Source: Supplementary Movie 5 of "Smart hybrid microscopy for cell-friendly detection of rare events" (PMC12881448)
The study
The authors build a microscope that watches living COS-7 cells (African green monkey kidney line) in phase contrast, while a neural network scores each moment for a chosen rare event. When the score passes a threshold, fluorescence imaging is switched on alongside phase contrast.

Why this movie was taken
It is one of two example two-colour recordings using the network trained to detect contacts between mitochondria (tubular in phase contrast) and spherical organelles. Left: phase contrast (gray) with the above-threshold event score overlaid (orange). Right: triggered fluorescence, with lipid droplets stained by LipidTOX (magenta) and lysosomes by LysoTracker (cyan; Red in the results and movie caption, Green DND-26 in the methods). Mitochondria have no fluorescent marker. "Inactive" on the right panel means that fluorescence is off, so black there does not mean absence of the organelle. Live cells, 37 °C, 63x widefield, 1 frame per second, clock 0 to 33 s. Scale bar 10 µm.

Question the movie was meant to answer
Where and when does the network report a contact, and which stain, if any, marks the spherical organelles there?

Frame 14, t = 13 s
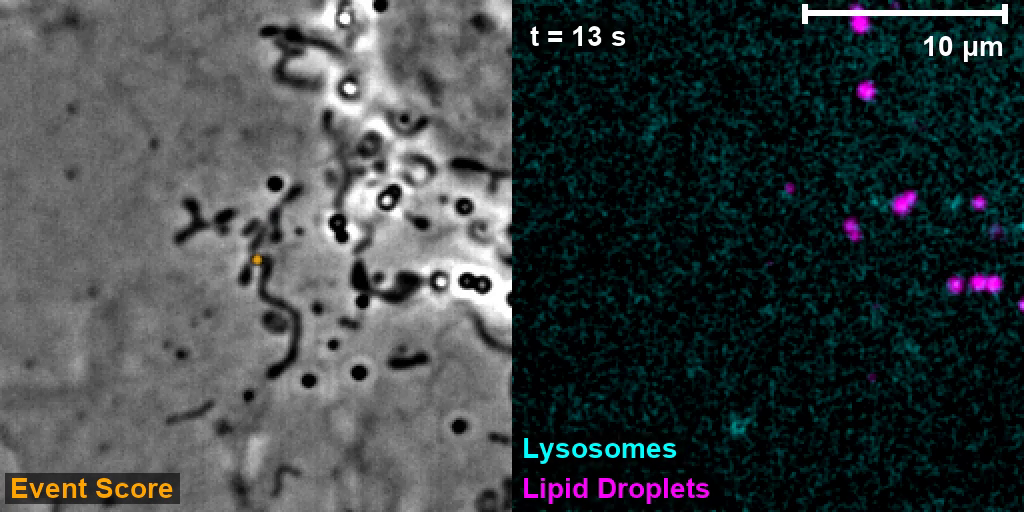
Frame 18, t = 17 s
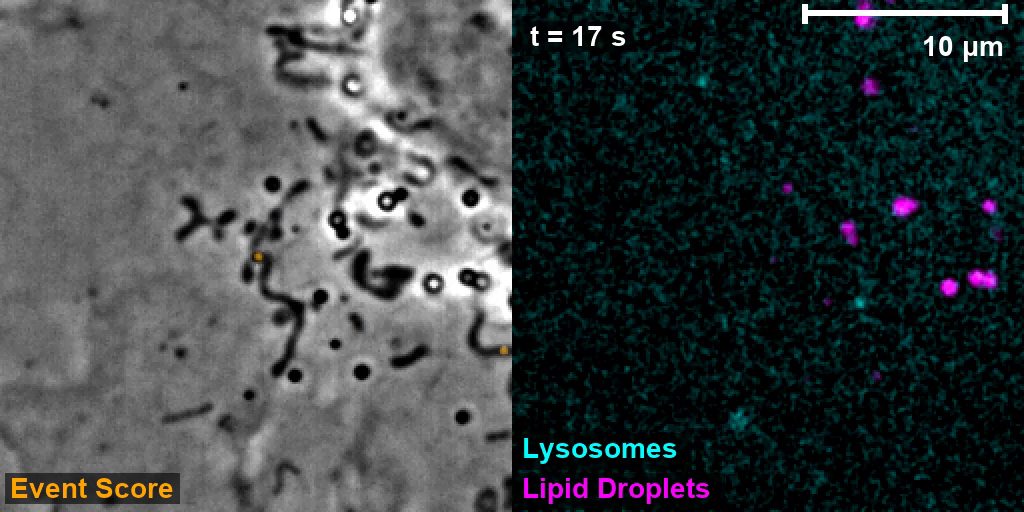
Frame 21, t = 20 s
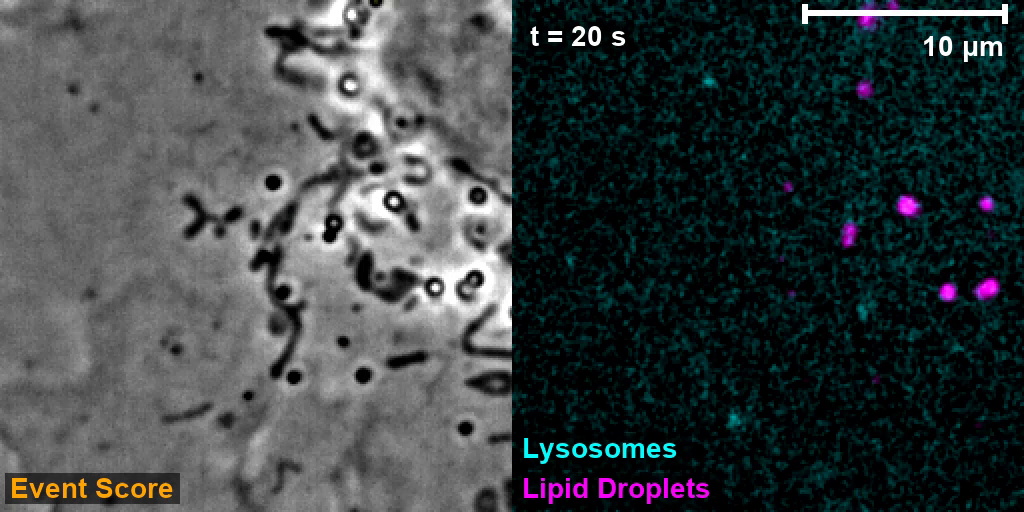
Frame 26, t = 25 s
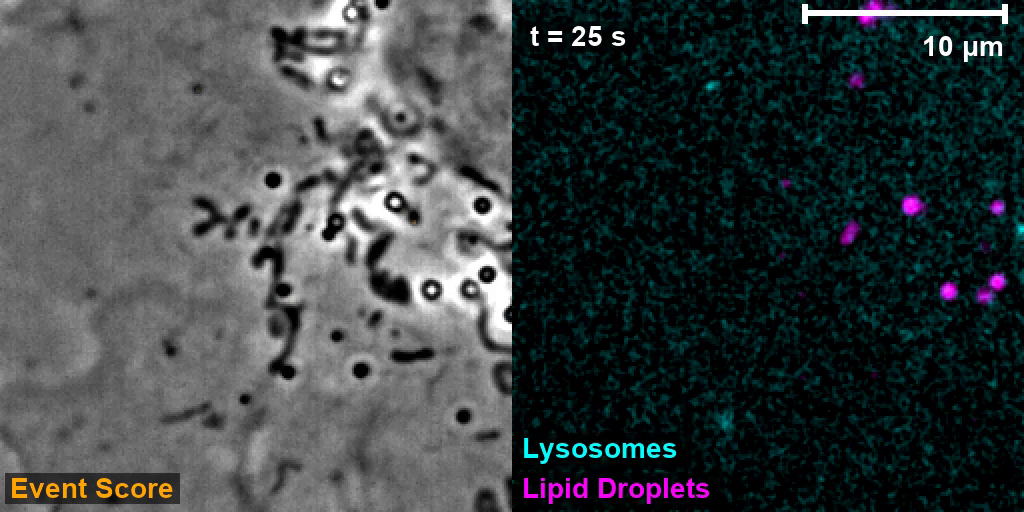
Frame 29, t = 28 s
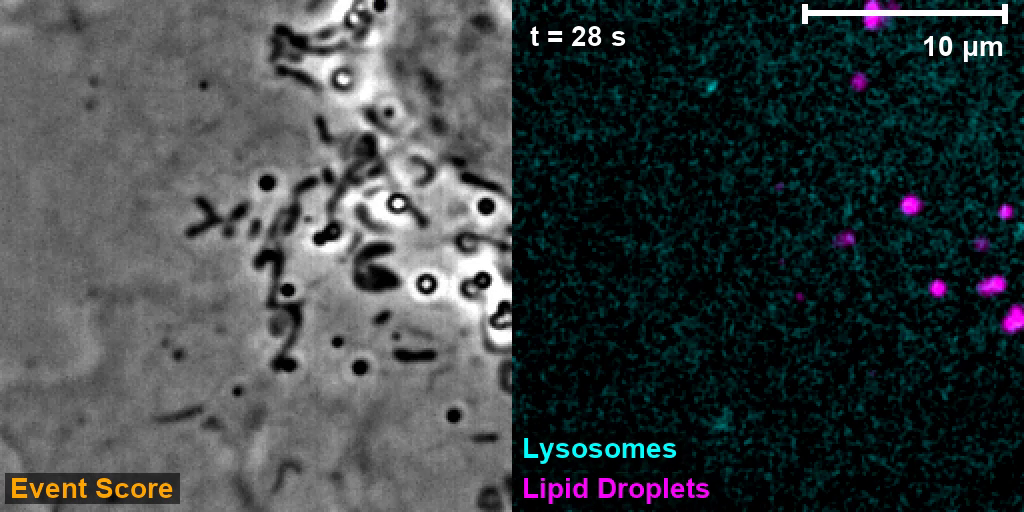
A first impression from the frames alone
The LipidTOX speck credited to the longest-scored contact may belong to a separate, isolated sphere. Seen: if the bright LipidTOX droplets are used to register the two panels, the persistent dim speck in this region falls on the isolated haloed sphere well above the scored site. It persists to about 29 s, then fades out. I cannot make out an equally clear speck at the scored upper end itself. This conflicts with my notes and summary, which placed the speck at the contact. Inference: the partner in the 3 to 19 s contact may carry neither stain. It could be a non-lipid vesicle, a peroxisome or a piece of mitochondrion. The apparent mismatch of stain and score at 30 s (stain lost as score returns) would then be two unrelated places. This changes the main answer, so it should be settled first.

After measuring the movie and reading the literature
The contacted sphere does carry lipid stain
In the one contact examined, a faint lipid-stain spot sits at the organelle touching the mitochondrion, separate from the brighter spot on an isolated sphere nearby, so the partner is most likely a small lipid droplet.

First, the limits. This is one contact in one display-clipped movie. The decisive tests, raw registered channels and extra organelle markers, could not be run. At 3-12 s fluorescence was off, so the partner's identity is known only from 13 s.

The question is whether the body at the upper end of the long mitochondrion carries lipid stain, or whether its stain was borrowed from an isolated sphere above it. The first reader was right that the brighter speck belongs to the isolated sphere. But a second, fainter spot lies at the scored site. It is present in 17 of 17 frames from 13 to 29 s, with band-passed peaks of 13.9-47.0 against 2.3-3.0 for the 99th percentile of droplet-free windows. Windows around the site are empty except where they overlap a neighbouring stained sphere. In the seven frames with score and stain together, the spot keeps a steady offset from the score, in the same direction as that of the isolated sphere, and moves with it. Its brightness is barely correlated with the isolated sphere's (r=0.18), so it is no ghost. A separate mitochondrion shows only background; the long one could not be cleanly separated from passing spheres in 5 of 8 frames. LysoTracker is not above noise.

Within this movie, that meets the reader's own refutation criterion. A small, weakly stained lipid droplet is the best explanation; the stain is seen, the droplet identity and true contact are inferred.

The evidence against deserves equal weight. When the score returns at 30-32 s, stain is absent in two frames and marginal in one. This is the same site, not two unrelated places. A neighbouring sphere also loses its stain in four frames and regains it, so loss of focus or the display floor is favoured; departure of the droplet is not excluded. Scored places without stain also exist: 4 of 17 fluorescence-on spot-frames here, 5 of 15 in Movie 4, and 19 of 38 in Movie 2. Hence nothing is claimed about contacts in general. Movie 2's main contact is stained in 19 of 19 fluorescent frames.

The paper already plots this event in Supplementary Fig. 5c, with faint magenta on the scored sphere and bright magenta on the isolated one; it ends before the loss. Its text says the assay separates droplet from lysosome contacts. Reversible droplet-mitochondrion contacts are known. The finding reduces to two spheres with two specks, one faint.

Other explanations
1. Partner carries neither stain (first reader): about 6%. Against: 17 of 17 frames above null. For: frames 31 and 33 show score without stain, and stain-free scored sites occur elsewhere (4 of 17 fluorescence-on scored spot-frames in this movie including those two; 5 of 15 in Movie 4; 19 of 38 in Movie 2).
2. Ghost or spill-over of the isolated sphere: under 2%. Against: compact separate peak about 75 px away; brightness of the two is barely correlated (r=0.18, 17 frames).
3. LipidTOX in the mitochondrion itself: about 3%. Against: Y-shaped mitochondrion at background in 8 of 8 frames (1.5-2.3). Long mitochondrion at background in 3 of 8 frames (14, 15, 23); in the other 5 the mask reads 13-25, which I attribute to moving neighbouring spheres inside the box but did not separate.
4. Droplet above or below the mitochondrion without contact: not excluded in widefield.
5. After 29 s the droplet has left and the score marks the hooked mitochondrial tip: about 30% for that late phase; no new red peak was found nearby, which does not favour lateral departure.

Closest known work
Nearest: PMC12881448 (source; passages and Supplementary Fig. 5c opened): same event, faint lipid stain visible at the scored sphere. Left over: only the numbers and the unplotted loss after 29 s, n = 1.
PMC10582609 (passages opened): real-time tracking of reversible, intermittent lipid droplet-mitochondrion contacts; same kind of contact, different probe, starvation setting, no event score.
PMC7769837 (passages opened): review of dynamic versus anchored droplet-mitochondrion contacts; no phase-contrast scoring.
PMC12914761 (passages opened): phase-contrast look of droplets changes from dot to ring with size and ring appearance varies with focus; no mitochondrial contact scoring.

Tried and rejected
LysoTracker at the site: nothing above random windows in 21 frames. Whole-panel null: site ranks only p 0.04-0.06 in frames 14-20, because windows holding bright droplets are included; the droplet-free and local nulls are cleaner. Global focus or bleaching as the cause of the loss: phase sharpness 1.59-1.71 throughout and bright-pixel counts 5596-6335 in frames 14-34, with small dips at the end (sharpness 1.59 in frame 33; 5596 bright pixels in frame 34), so a slight contribution is possible. The automatic count in a check included fluorescence-off frames as 'none'; I removed 9 in the main movie and 6 in Movie 4. Its 'both' calls in Movie 2 are codec noise, as that movie has no green stain.

